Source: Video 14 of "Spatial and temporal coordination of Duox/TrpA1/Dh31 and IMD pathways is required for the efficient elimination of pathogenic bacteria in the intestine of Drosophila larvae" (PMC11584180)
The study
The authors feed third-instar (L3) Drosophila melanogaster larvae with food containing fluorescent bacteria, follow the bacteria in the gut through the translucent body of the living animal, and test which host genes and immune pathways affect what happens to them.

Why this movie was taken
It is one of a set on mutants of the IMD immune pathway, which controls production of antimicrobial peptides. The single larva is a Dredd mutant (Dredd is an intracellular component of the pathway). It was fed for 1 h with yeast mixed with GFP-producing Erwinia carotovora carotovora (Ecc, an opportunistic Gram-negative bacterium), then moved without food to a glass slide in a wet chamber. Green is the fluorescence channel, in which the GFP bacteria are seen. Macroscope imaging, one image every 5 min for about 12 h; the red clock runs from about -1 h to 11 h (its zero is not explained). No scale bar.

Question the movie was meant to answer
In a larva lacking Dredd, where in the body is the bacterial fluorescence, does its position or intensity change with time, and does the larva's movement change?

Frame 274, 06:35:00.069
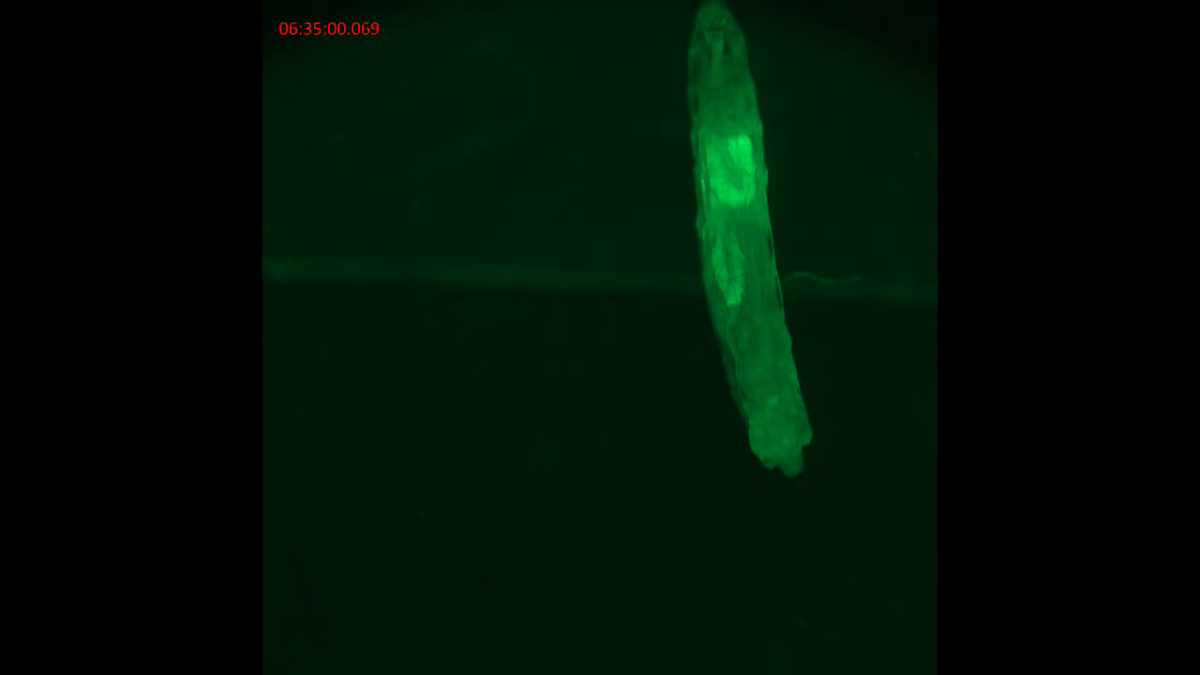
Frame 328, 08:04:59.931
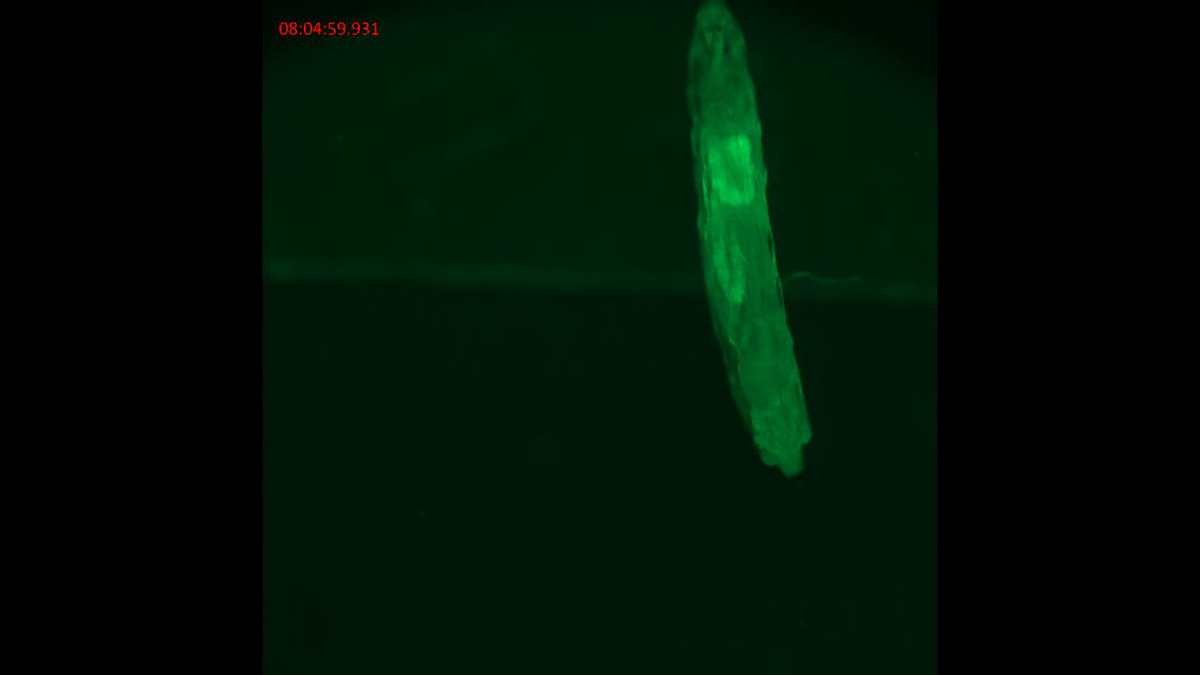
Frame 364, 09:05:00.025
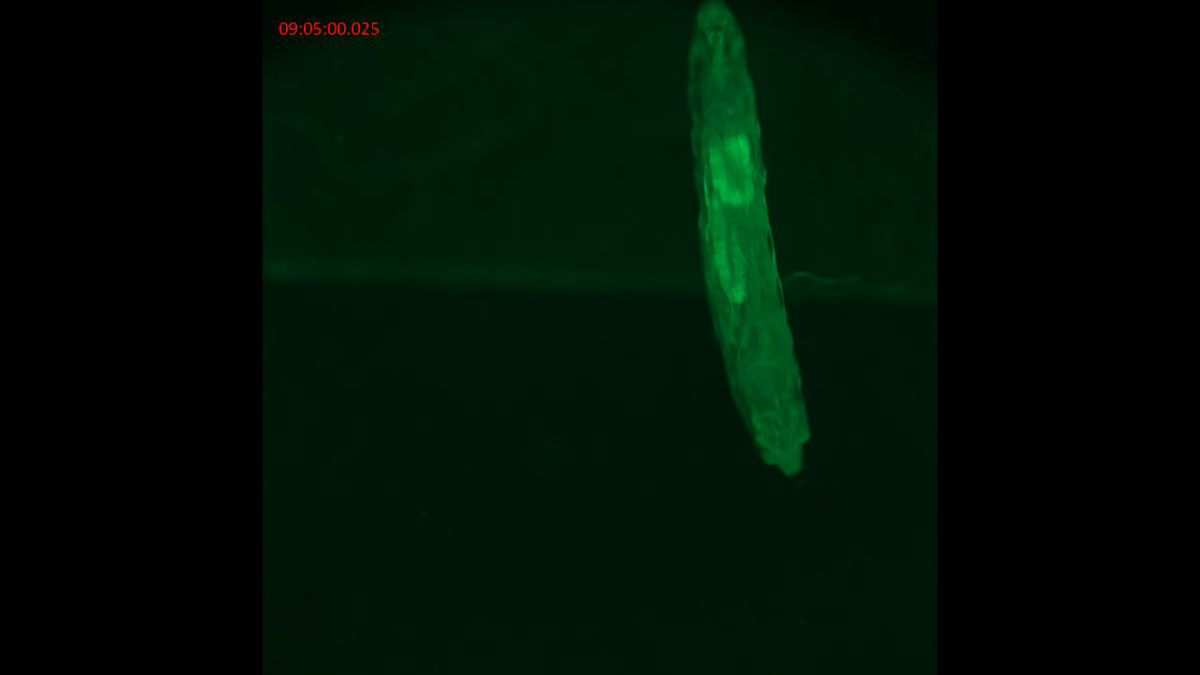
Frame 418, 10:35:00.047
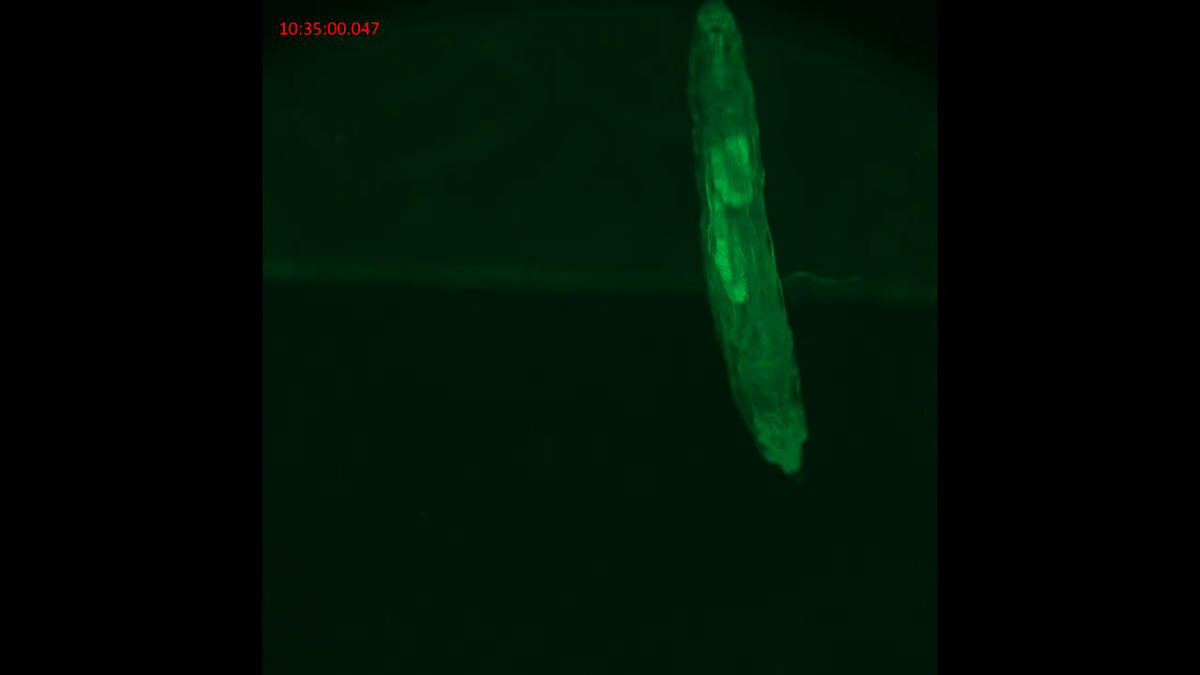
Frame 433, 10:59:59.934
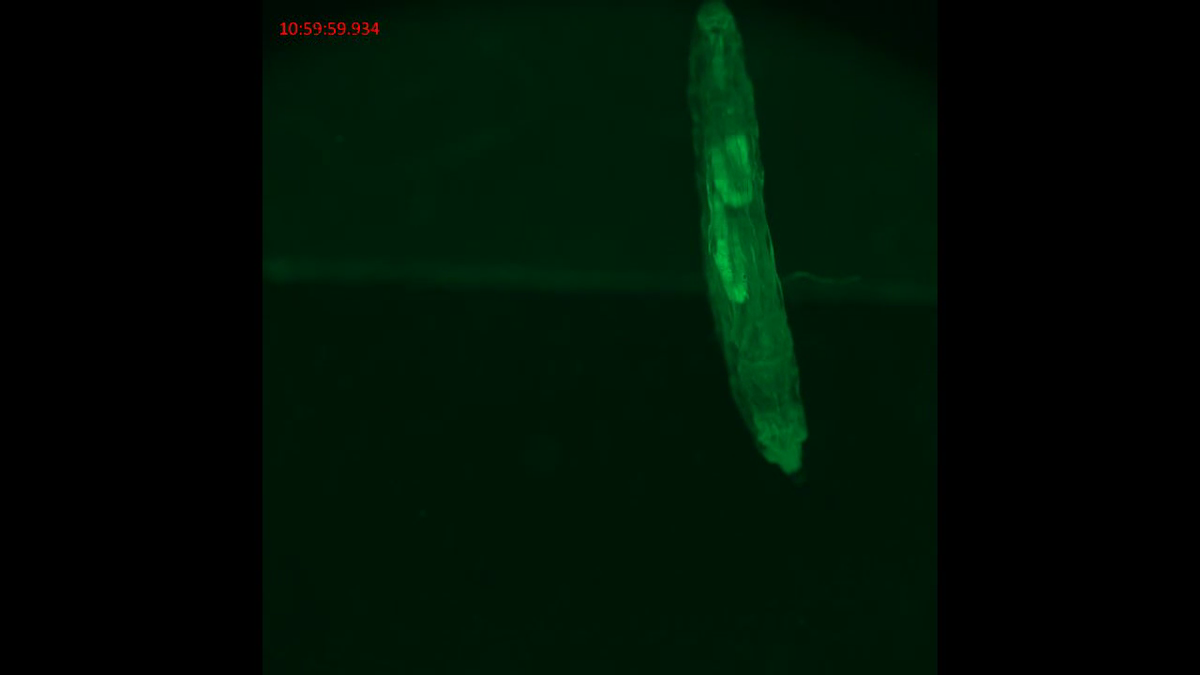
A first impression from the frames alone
The hairpin brightens a second time in a motionless animal and ends brighter than the Ecc loop. From about 9 h 30 to 10 h 40 the outer strand gains signal while the loop and adjacent tissue fade, so it is a local gain and not only contrast. It has an abrupt front edge, its tip does not advance and no front connects it to the loop. Possibilities are late bacterial growth in a downstream gut segment seeded by a few cells, GFP entering a compartment of more favourable pH, autofluorescence of dying tubule or midgut cells, or clearer optics as overlying tissue shrinks. An outgrowth site away from the main load would be unexpected.

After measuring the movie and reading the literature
A gut-like tube brightens late after movement stops
In one larva lacking the immune gene Dredd, about four hours after it stopped moving, one strand of a folded tube behind its bacteria-filled gut loop gained a little green signal in about an hour while most of the body faded; the movie cannot show whether bacteria grew, existing GFP became brighter or dying tissue glowed.

What could not be tested comes first: there is one Dredd movie, one colour, no unlabelled or heat-killed control and no dissection. Cause is open.

What is seen: a Dredd-mutant larva keeps GFP Ecc in a bright anterior loop, and its movement ebbs between 3.5 and 5 h. A thinner tube folded like a hairpin lies behind the loop and gains signal during the first hours. From 9.2 h its outer strand rises from 131 to 149, then levels off by about 10.3 h. Noise is half a unit, the earlier maximum was 137, and all 25 displaced boxes also gain. The tip follows. Inner strand, gap, loop and far flank fade; background is flat. The largest gain among 20,107 body windows lies on this strand, its width is unchanged, and the loop edge and tip stay within 1 px.

What limits it: the strand gains about 14%, but the hairpin as a whole gains 3% and stays below its own level at 6 h. It overtakes the loop mainly because the loop fades. The body shrinks by 8% from 8 h on, and contrast is helped by a falling floor. The tail's rise looks like compaction. The strand is not isolated: it joins the loop's left limb, although the segment between was fading and no front passes along it.

No other movie shows the hairpin effect (0 of 5). Late gains of other forms occur in 4 of 5, including the control, where signal near the old blockage site jumps from 38 to 61 within about 15 minutes. A late local gain is therefore not peculiar to IMD mutants.

What is inferred: continuity, fixed tip and sharp edge suggest midgut behind the loop. Earlier work puts a valve-like junction before an acidic midgut region that restrains bacteria. Growth of bacteria that slipped past, or brighter GFP after acidity is lost, would fit. So would autofluorescence of dying cells or tubules, or small changes in tissue position and clarity. I put luminal GFP at 0.45, without deciding between growth and brightening.

The paper says bacteria stay anterior while larvae become immobile, prints this movie as a tiny montage, and has no counts this late. Its PGRP-LC montage shows late posterior signal without comment. No earlier report was found. This is a real but small effect in a single, presumably dead larva; outgrowth is not shown.

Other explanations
1. Autofluorescence of dying gut or Malpighian tubule cells (0.27). For: gain long after stillness; tubules autofluoresce in insects (mosquito abstract). Against: continuity with the loop; inner strand does not rise; no travelling front as in dying worms (abstract). One green channel cannot decide.
2. Optics, or slight tissue movement or compaction (0.23). For: area falls 8% and sharpness of flank and cuticle rises; whole-hairpin signal hardly changes; in the control a jump occurs within about 15 min, which suggests a shift in position or lumen content. Against: neighbouring strand and gap fall, strand width constant, loop edge and tip fixed within 1 px; the strand levels off while the body still shrinks.
3. Bulk transfer of bacteria from the loop (0.05). Against: the segment between falls first (139 at 5.7 h to 121 at 9.7 h) and no front passes.
4. Display rescaling or illumination drift: rejected, background flat.

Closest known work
Nearest opened: PMC11584180 (source; passages read). Same animal: anterior persistence, immobility, presumed death; posterior proliferation when blockage fails. Left as new: only that one strand behind the loop gains signal late in this one animal.
PMC2933646 (passages read): Dh31 cells and a narrow, bent, valve-like junction before the acidic midgut; a candidate for the abrupt edge, no bacteria or death.
PMC4890030 (passages read): larval acidic region depends on V-ATPase and restrains bacteria; no imaging after death.
PMC7315124 (passages read): Ecc15 loads in L3 larvae are transient, cleared by 24 h; no post-mortem imaging.
PMC3720247 (abstract only): blue death fluorescence wave in C. elegans intestine.
PMC10778832 (abstract only): mosquito tubule autofluorescence.
No paper on a local late green rise in dead larvae fed GFP bacteria was found in ten or fewer searches.

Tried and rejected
Illumination or display drift (background flat); splicing (regular triplicates only); saturation (none late); misplaced box (25 shifts all positive); wave from the loop (no ordered delay). My earlier statement that the control lacked any late gain was wrong, and my earlier reading of the tail as real brightening is weakened. Optical change is rejected only as sole cause of the strand's gain over its neighbours. First view used a wrong crop; first script ran out of memory.

